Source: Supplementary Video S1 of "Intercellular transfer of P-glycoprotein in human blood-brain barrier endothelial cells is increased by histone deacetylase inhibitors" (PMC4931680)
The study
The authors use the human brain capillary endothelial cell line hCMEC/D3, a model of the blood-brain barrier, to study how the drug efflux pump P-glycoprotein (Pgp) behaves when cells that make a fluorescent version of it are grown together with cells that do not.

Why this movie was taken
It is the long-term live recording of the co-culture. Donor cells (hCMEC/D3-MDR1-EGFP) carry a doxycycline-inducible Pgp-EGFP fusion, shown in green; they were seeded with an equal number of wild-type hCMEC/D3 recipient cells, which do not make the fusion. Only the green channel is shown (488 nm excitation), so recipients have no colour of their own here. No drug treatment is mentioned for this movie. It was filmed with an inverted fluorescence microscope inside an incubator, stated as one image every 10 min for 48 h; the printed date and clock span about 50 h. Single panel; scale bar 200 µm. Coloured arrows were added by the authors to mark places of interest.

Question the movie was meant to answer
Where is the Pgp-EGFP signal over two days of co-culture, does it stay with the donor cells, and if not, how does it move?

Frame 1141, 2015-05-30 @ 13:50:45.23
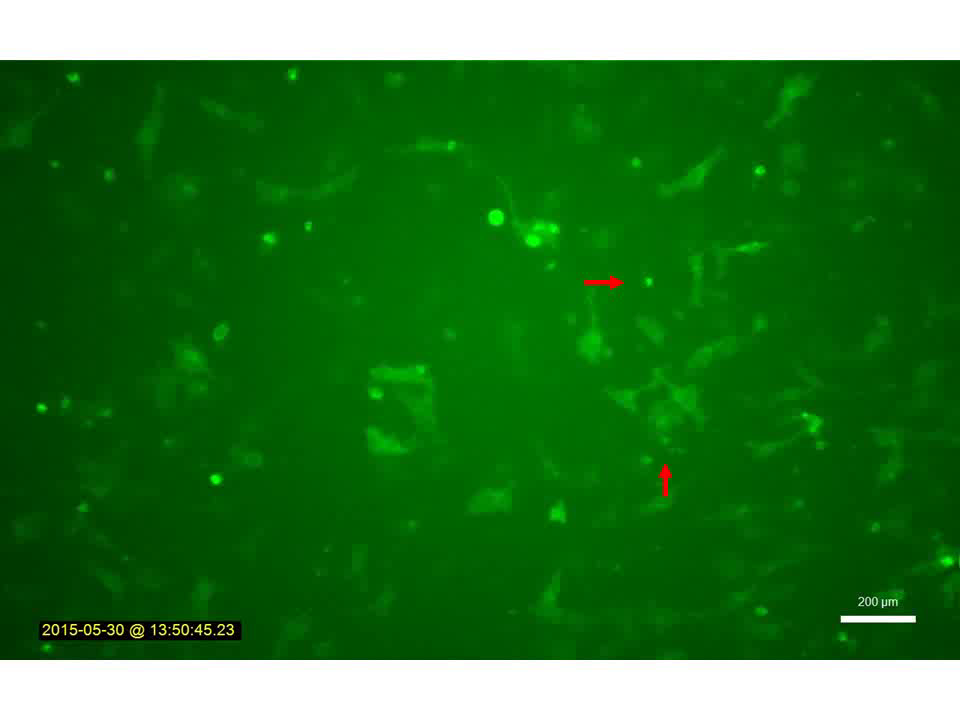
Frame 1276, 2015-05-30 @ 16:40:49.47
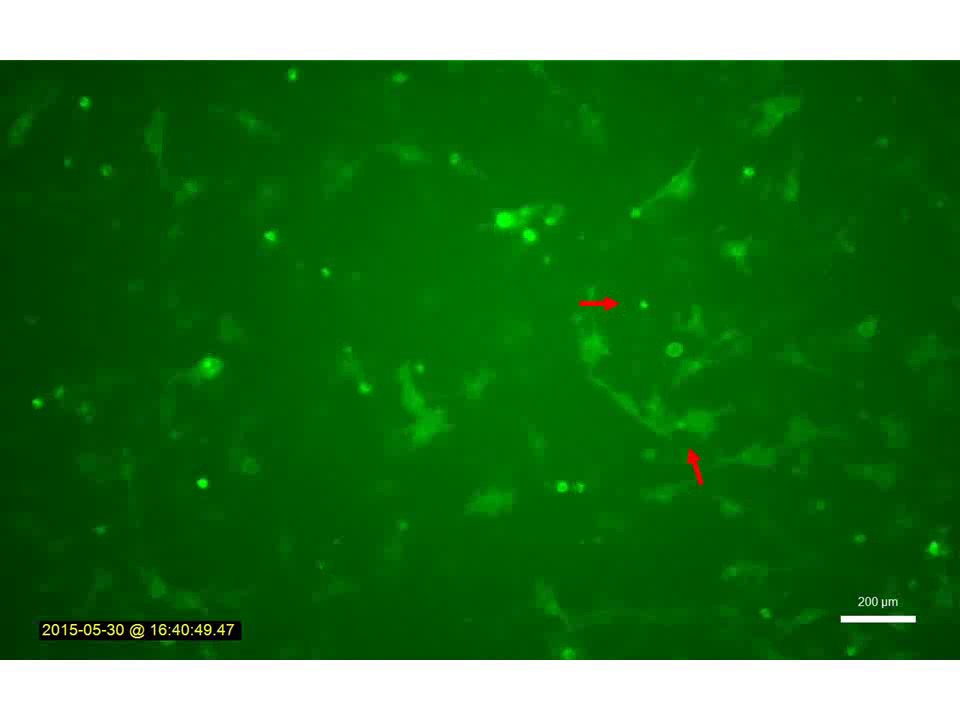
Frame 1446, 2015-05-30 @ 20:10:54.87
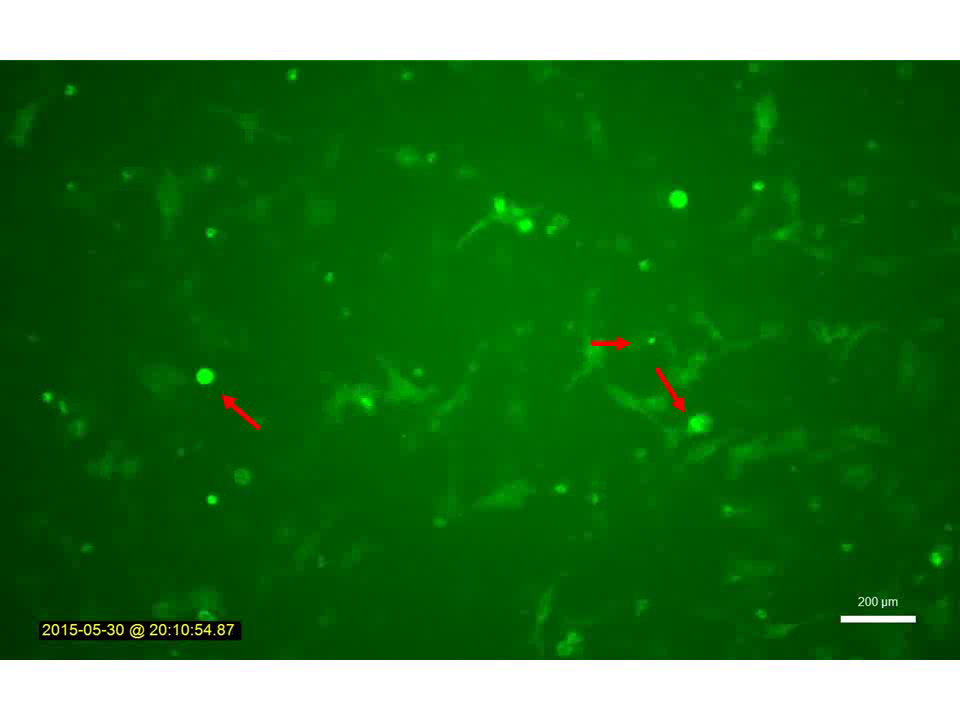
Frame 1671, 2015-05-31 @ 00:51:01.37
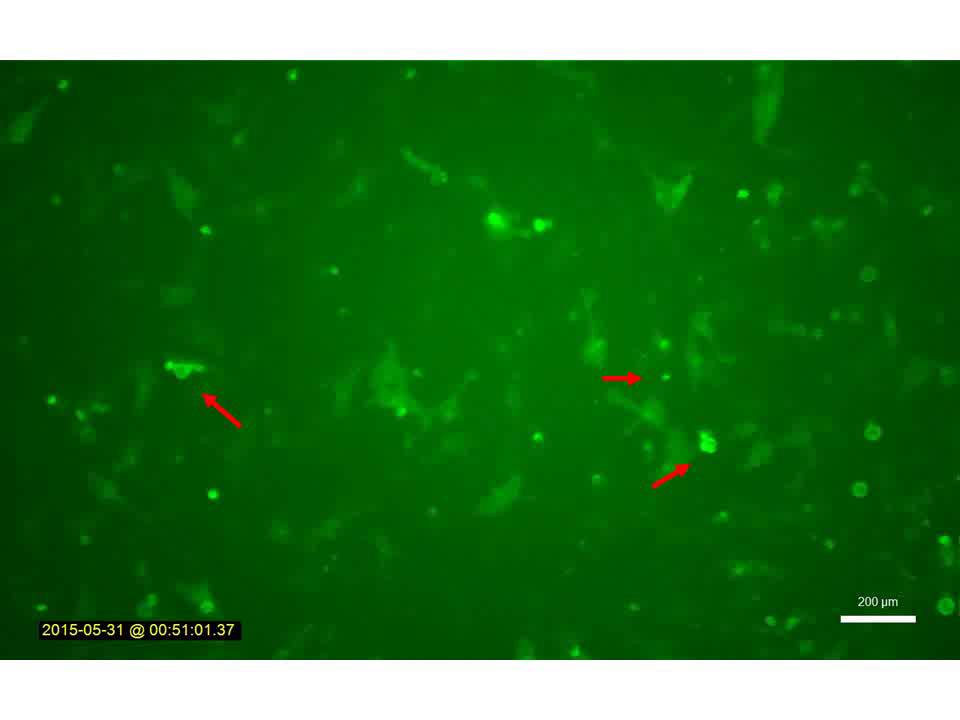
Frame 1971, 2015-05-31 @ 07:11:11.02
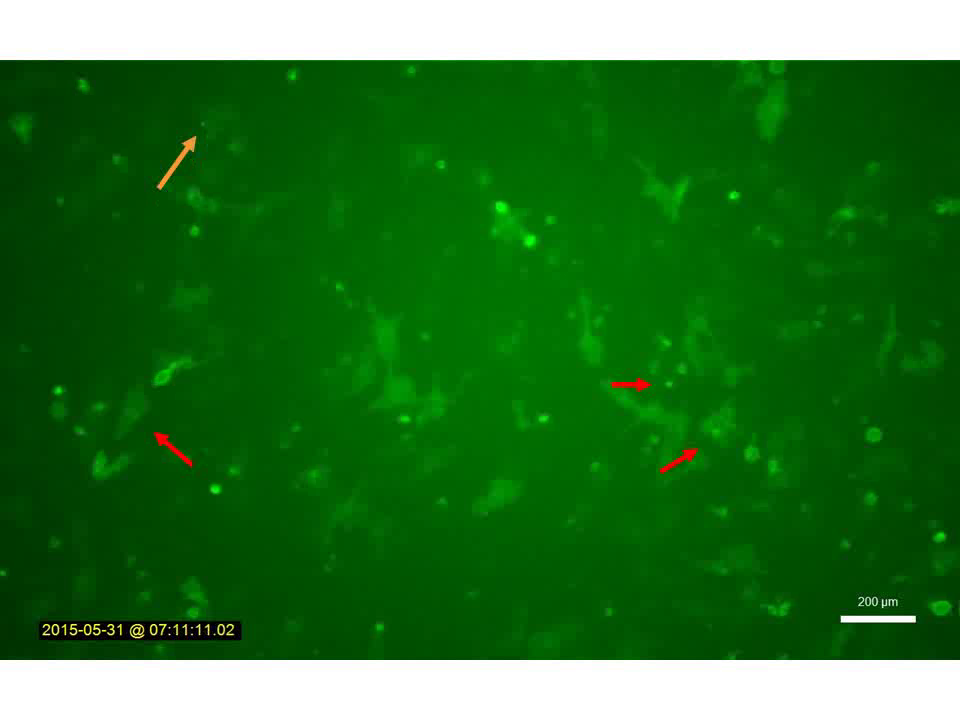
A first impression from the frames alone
Two compact Pgp-EGFP bodies travel the same way along one lane and converge, with no visible carrier. Between about 17:10 on 30 May and 03:11 on 31 May the arrowed spot moves steadily about 230 µm downward, roughly 23 µm/h by my estimate from the contact sheets. A spread cell lower in the field stays almost in place, so whole-field drift does not explain this. A second small round body follows the same lane faster. The gap closes from about 240 µm at 18:40 to about 80 µm by 01:51, and then the approach stops. A faint strand seemed to join them around 22:30. The speed is plausible for a crawling cell, unlike the roughly 20 µm/min of the free particle. Inference: an unlabelled recipient may carry the spot, a tether may be shortening, or a small motile cell may follow a track left by another. The movie does not choose between these. If a recipient is the carrier, its motion would be exposed only by its cargo.

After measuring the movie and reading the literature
Two glowing bodies drift together, then part
In a culture of brain-vessel cells, two compact glowing bodies travelled a few hundred micrometres the same way, nearly met and then separated; nothing shows them tied to each other, and whether hidden cells carried them or they crawled by themselves cannot be settled from this one-colour movie.

Two compact Pgp-EGFP bodies do cross a cell-poor gap in the same direction. The arrowed lower one moved 235 µm in 10 h (23.5 µm/h); the upper moved 327 µm in 7.5 h (43.6 µm/h). The field shifted by less than a pixel, and among 37 compact tracks, median net speed 6.5 µm/h, these two rank first and third. This is one pair in one movie.

The description needs correction. The approach did not stop at 01:51: the gap fell to about 38 µm near frame 1901 and reopened to 90 µm by 2101. The lane is loose, with paths about 23 µm apart and a lag of 3-5 h. The faint strand is real but brief, and looks like a dim spread body that arrives from the lower right.

The strand is not a shortening tether. The gap closed equally fast before it appeared, went on closing after it left, and the lower body moved away from its supposed puller. The velocity correlation (0.59; 4.8% of other pairs as high) rests on nine bins for a pair chosen by eye.

What moves them is not settled. The deciding tests, phase contrast and a recipient label, are unavailable. A connected-region test, which found the lower body joined to a spread cell in 6 of 6 control frames at 961-1061, found it isolated in 18 of 25 frames of the descent. This goes against a visible carrier there. The upper body was never isolated at that threshold, but was joined to a clearly spread region in only 12 of 25. Of five other fast tracks, two were mostly isolated bodies, two lay within or on spread cells and one was mixed.

I still slightly favour passengers (about 50%): the lower body earlier sat on a cell that then left it behind, and its peak halved, more than in any of 12 other long tracks, which fits debris. Self-propelled small cells (about 35%) remain a serious rival, especially for the upper body, which is about 24 µm wide and resolved. Transport by a recipient is possible but unseen, because dim donors and recipients look alike.

The authors arrow the lower body as vesicular transfer; Figures 1-4 and S1 give no path, partner or carrier. The nearest known result is cell-attached Pgp-bearing aggregates from the same laboratory. What is left is a measured path, and a caution that this arrowed "vesicle" appears about 15 µm wide at this resolution and moves for many hours by an unknown means.

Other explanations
1. Self-propelled small or rounded fluorescent cells (about 35%; stronger for the upper body, which is resolved at 24 µm, changes shape and keeps dim adjoining material). For: movement continues when isolated; fast track 266 is simply the bright core of a crawling spread cell. Against, for the lower body: it stays compact for 23 h and its peak falls to 0.51, against 0.69-1.21 in 12 other long tracks. The fading suggests debris but does not prove it.
2. Shared carrier, followed track or other coupling (about 8%). For: similar paths, correlation 0.59-0.73. Against: twofold speed difference, 23 µm offset, the upper veers right and they part after frame 1901.
3. Shortening tether (about 3%). Against: gap closes about 27 µm/h before the strand and about 25 µm/h during it; the lower body moves away from the upper; closing continues after the strand goes.
4. Drift or tracking artefact (about 2%). Against: field shift <1 px, bystanders nearly still. Loose debris moved by medium (about 2%): nearby bodies do not share the velocity.

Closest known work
Nearest, opened at passages: PMC7602420 (same laboratory, review). Pgp-bearing vesicle aggregates ("barrier bodies") stay attached to the apical side of brain endothelial cells and contain both donor and wild-type markers. Same: Pgp-EGFP bodies held on cells in co-culture. Differs: drug-induced, and no long-range movement in the passages read. Left as new: the measured path of two such compact bodies in one untreated co-culture.
PMC4931680 (source, opened): same lower body arrowed; no tracking.
PMC6695441 (opened at passages): 21 normal cell lines take up dead cells, human umbilical vein endothelial cells 5.1%; fixed assay, no tracking.
PMC8330100 (opened at passages): Pgp-EGFP transfer and barrier bodies in RBE4; no such movement.
PMC7612538 (abstract opening only): live corpse tracking in fly macrophages.
PMC12074657 (opened at passages): endothelial networks; no match.
No hCMEC/D3 crawling speed was found.

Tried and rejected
Drift: rejected. Tether contraction: rejected on timing and direction. "Approach stops at 01:51": rejected. First correlation (0.63) used bins out of step with the 10-min imaging; redone with a null. Brightness ring as carrier test: inconclusive; replaced by a connected-region test with a positive control, which did not show a carrier for most of the lower body's descent. True size of the lower body: not resolvable. Free-particle speed: not measured.

